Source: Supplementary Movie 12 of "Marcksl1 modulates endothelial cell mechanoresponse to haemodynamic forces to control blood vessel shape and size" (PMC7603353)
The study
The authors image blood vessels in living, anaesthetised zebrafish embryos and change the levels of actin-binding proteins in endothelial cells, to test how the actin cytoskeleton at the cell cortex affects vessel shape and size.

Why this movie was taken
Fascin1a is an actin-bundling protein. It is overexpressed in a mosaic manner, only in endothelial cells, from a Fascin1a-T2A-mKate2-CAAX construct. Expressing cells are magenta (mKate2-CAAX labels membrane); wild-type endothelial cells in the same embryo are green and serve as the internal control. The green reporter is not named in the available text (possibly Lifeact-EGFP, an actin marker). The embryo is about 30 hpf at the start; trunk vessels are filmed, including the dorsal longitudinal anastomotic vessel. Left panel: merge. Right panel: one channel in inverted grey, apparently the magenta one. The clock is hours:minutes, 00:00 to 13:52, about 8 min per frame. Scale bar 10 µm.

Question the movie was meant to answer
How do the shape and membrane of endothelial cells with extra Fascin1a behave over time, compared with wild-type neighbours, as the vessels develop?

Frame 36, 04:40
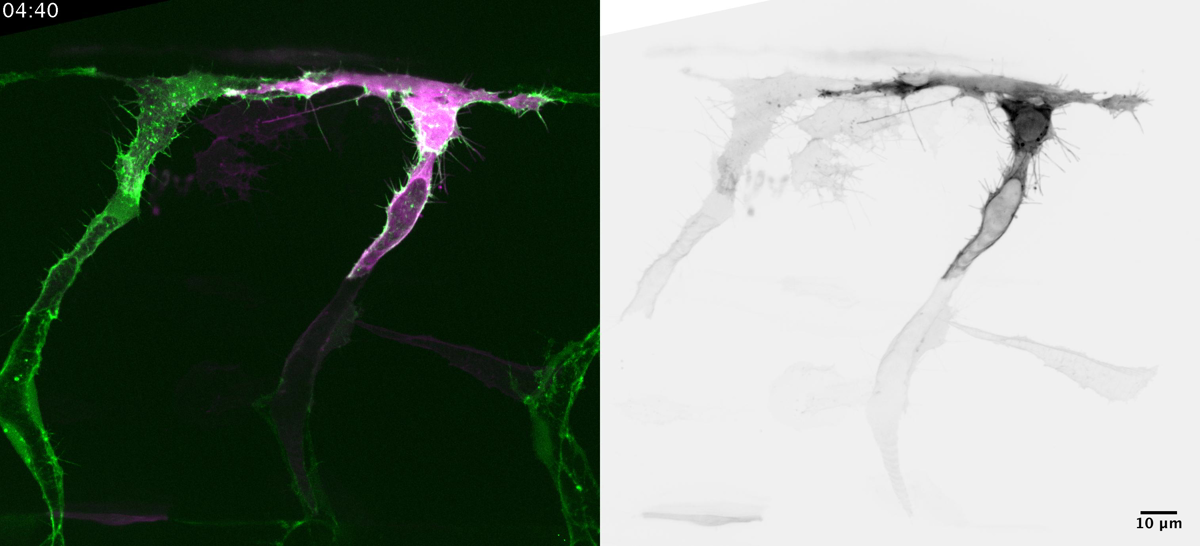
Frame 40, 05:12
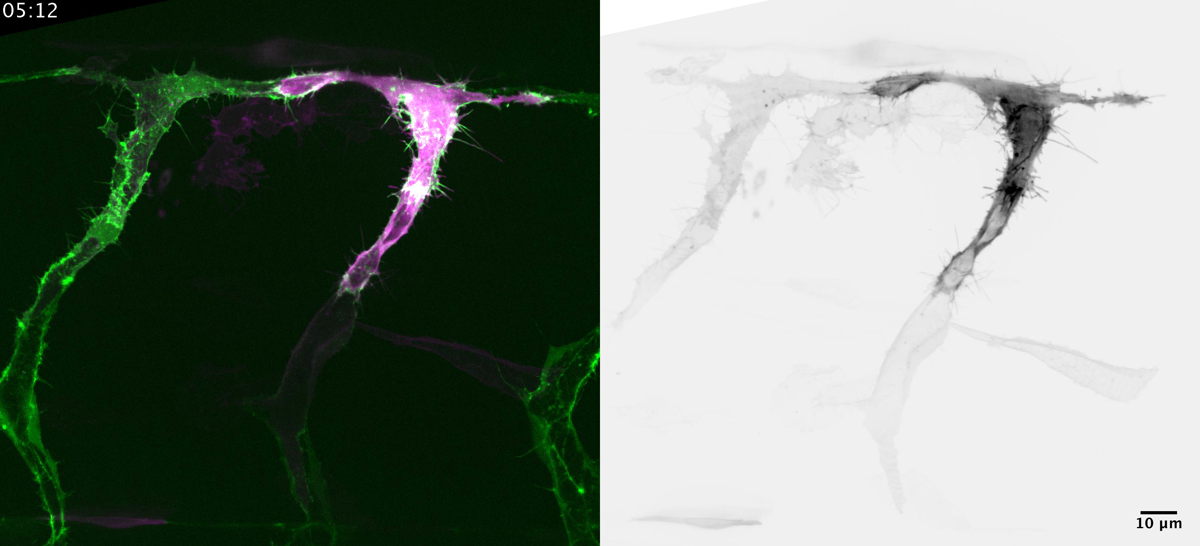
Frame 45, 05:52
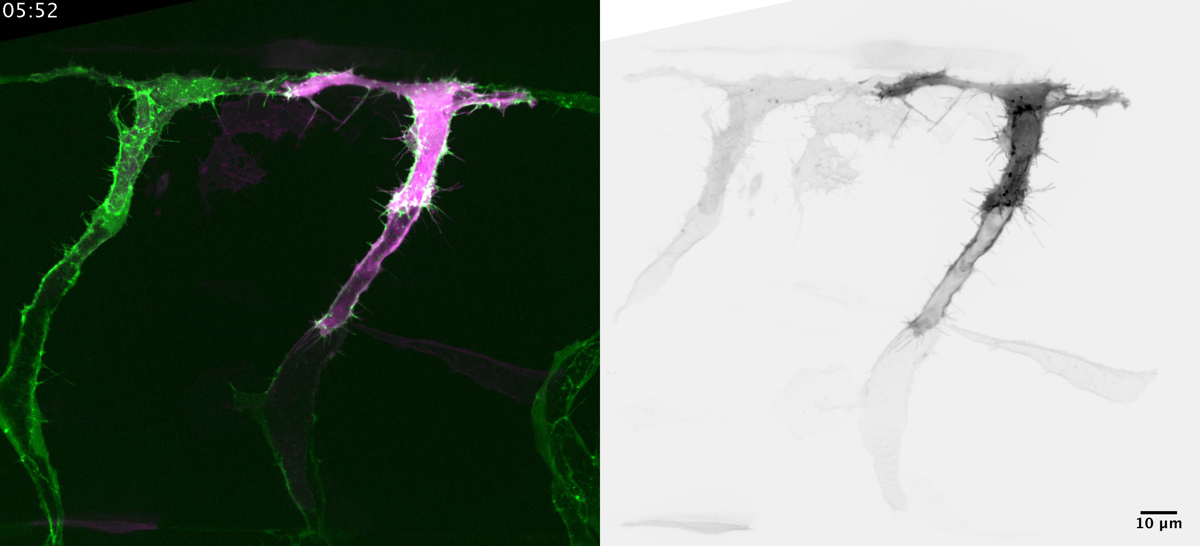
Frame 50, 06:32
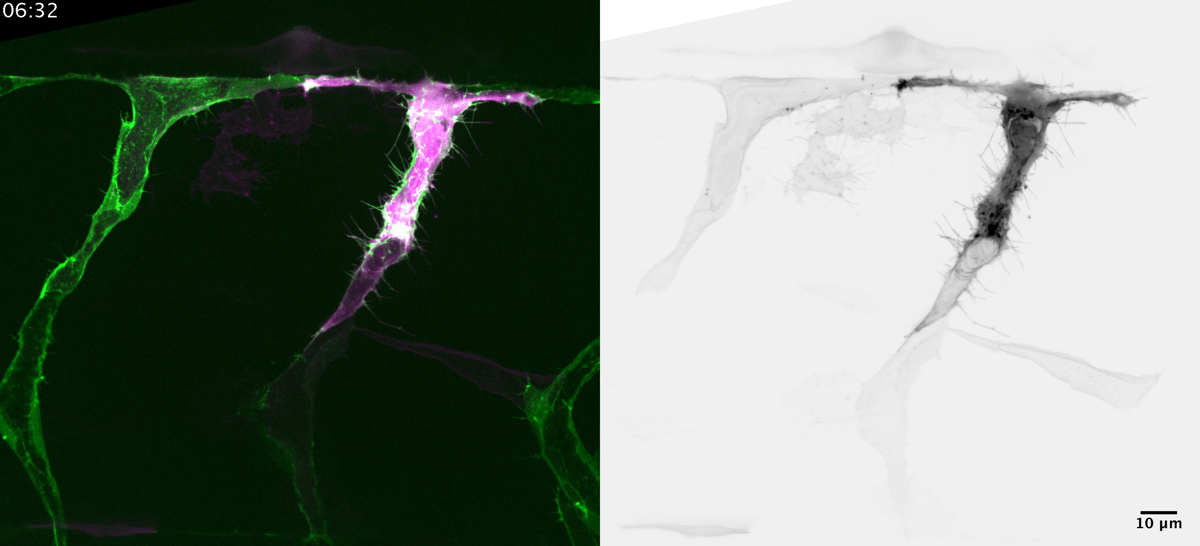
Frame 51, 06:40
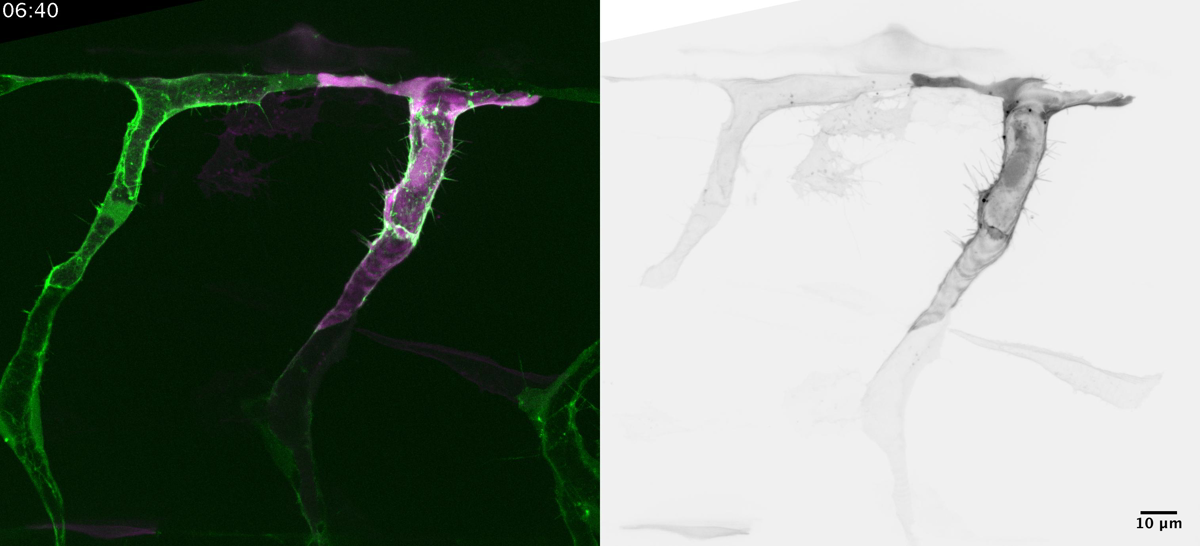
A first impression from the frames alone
A dense actin mass sits between the two expressing cells before the tube opens, then resolves into a thin band in one frame. Seen: actin builds at the bright cell's lower front from 04:40, becomes a dense mass from 05:12 to 06:32, and by 06:40 is a thin band across a widened stalk. The lower cell already has a dim core while the upper cell is still compact. The joined arm's actin-dense tip disappears in the same interval. Inference: the actin-rich contact may act as a plug whose release lets pressure through, or as the site that builds the last lumen connection. It may equally be a migrating front spread flat by pressure from elsewhere.

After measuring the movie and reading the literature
Actin-rich cell edge thins as vessel widens
In one growing zebrafish vessel the lower edge of a cell slides down over its neighbour as a thick actin-rich mass and becomes a thin band when the stalk above it suddenly hollows, but an unmodified vessel beside it shows a weaker version about 8 minutes earlier and a partition is still there afterwards in both, so the mass does not look like a plug being released.

What cannot be tested comes first. The movie has no junction marker, lumen dye or flow record, so cause and mechanism stay open, and all timing rests on 8 min frames in one embryo.

The observation is real in one Fascin1a stalk. A bright, actin-rich upper cell lies against a dimmer cell whose core is already pale, probably lumen, from about frame 32. From frame 35 to 50 the bright cell's lower edge moves down by about 28 µm and grows denser, though not smoothly: at frame 44 it is no brighter than the stalk above. At frame 51 the upper stalk is wider and pale and the mass is a thin band. Stalk membrane signal falls by 23% in that step; weak static structures dip by about 10%, so a small part may be acquisition. Part of the density is thickness, since actin relative to membrane is only about 1.0-1.35 times that further up.

The plug reading is not supported. A membrane septum is still present when the upper stalk is first hollow in 2 of 2 stalks. A pale pocket lies above the mass's lower edge before opening in 1 of 2. The Fascin1a cell's edge looks dense again at frames 53, 81, 96 and 99 in an open tube, although the measured ratio shows no enrichment in several other late frames. The wild-type neighbour has a dense edge that thins at frame 50, one frame earlier, so Fascin1a is not required for the sequence. A brief leak that re-sealed is not excluded.

The best reading, about 70%, is the leading edge of a cell sliding over its neighbour, bunched while the stalk is collapsed and spread when it opens. Against it: the wild-type edge does not descend steadily, its brightness falls only from 129 to 116, its widening was not shown, and Movie 3 has no clear case. Two wild-type vessels in Movie 1 have bright lower edges; none of four other movies shows the full sequence.

The paper cites this movie for wider lumens and Fig. 9a shows blebs; the Supplementary Information PDF was not opened. Paatero 2018 already describes actin-rich junction-based lamellipodia by which endothelial cells slide over each other before and after perfusion, and Yin 2024 describes junction rings that collapse and are inflated by blood pressure. What is left is one example, worth little without a junction marker and dye at one-minute intervals.

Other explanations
(a) Plug whose release lets pressure through from below: about 10%. The needed test (dye passage, or local ablation) cannot be run. For: the lower core is open first, and the change takes one frame. Against: septum still present when the upper stalk is hollow in 2 of 2 stalks; pockets above the mass beforehand in 1 of 2; dense edge in an open tube later. A leak that re-sealed within 8 min is not excluded.
(b) Site that builds the last lumen connection: about 12%, and compatible with the best reading. For: in 1 of 2 stalks the septum is lost next to this edge by frame 54. Against: in the wild-type stalk the septum outlasts the thinning of the edge. Needs an apical marker; not available.
(c) Thickness or projection artefact alone: about 5%. For: membrane rises with actin, ratio only 1.0-1.35x, and static structures dip about 10% at frame 51. Against: Lifeact is patchy and dense at the edge in 2 of 2 stalks. As a contributor it is very likely.
(d) Fascin1a causes the sequence: about 3%. Against: the wild-type neighbour shows a weaker version. Whether Fascin1a makes the mass denser or the change larger cannot be told from 1 versus 1.

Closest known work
Nearest: PMC6119192 (Paatero 2018; opened, passages read). F-actin-rich junction-based lamellipodia form at the front ends of elongating junctions, let endothelial cells move over each other; rearrangement occurs in non-lumenised and in inflated, perfused vessels. Same: actin-rich moving edge that can persist after opening. Differs: mainly DLAV, VE-cadherin/ZO-1 markers, no Fascin1a; the passages read do not describe a one-frame thinning at opening.
PMC11564304 (Yin 2024; opened, passages read): wild-type junctional rings form and collapse before stable luminal pockets; blood pressure inflates junctions into circles. Same: transient pockets, contact spread under pressure. Differs: DLAV, junction and myosin reporters.
PMC8380458 (2021; opened, passages read): luminal pockets arise between cells inside junctional rings and later connect. Differs: rasip1 mutants.
PMC11550478, PMC4610218: abstracts only.
Left as new: only the example itself, a large edge mass in one Fascin1a stalk that thins within one 8 min frame as the stalk hollows, with a wild-type neighbour one frame earlier.

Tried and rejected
Filopodia counting by opening was uninformative: masks missed most stalk filopodia and mixed vessels. Automatic front tracking jumped to other borders in some frames (for example 31, 32, 34, 36, 64, 72) and those values are not used. A steady descent in the wild-type stalk was expected and not found: its edge goes down to frame 42, then partly back. Widening of the wild-type vessel at frame 50 was not shown. Continuous actin enrichment of the edge after opening was not found: several frames show none. Repeated frames rejected; bleaching or exposure as sole cause rejected, though a 10% dip at frame 51 remains. Movies 11 and 13 cannot test the finding.

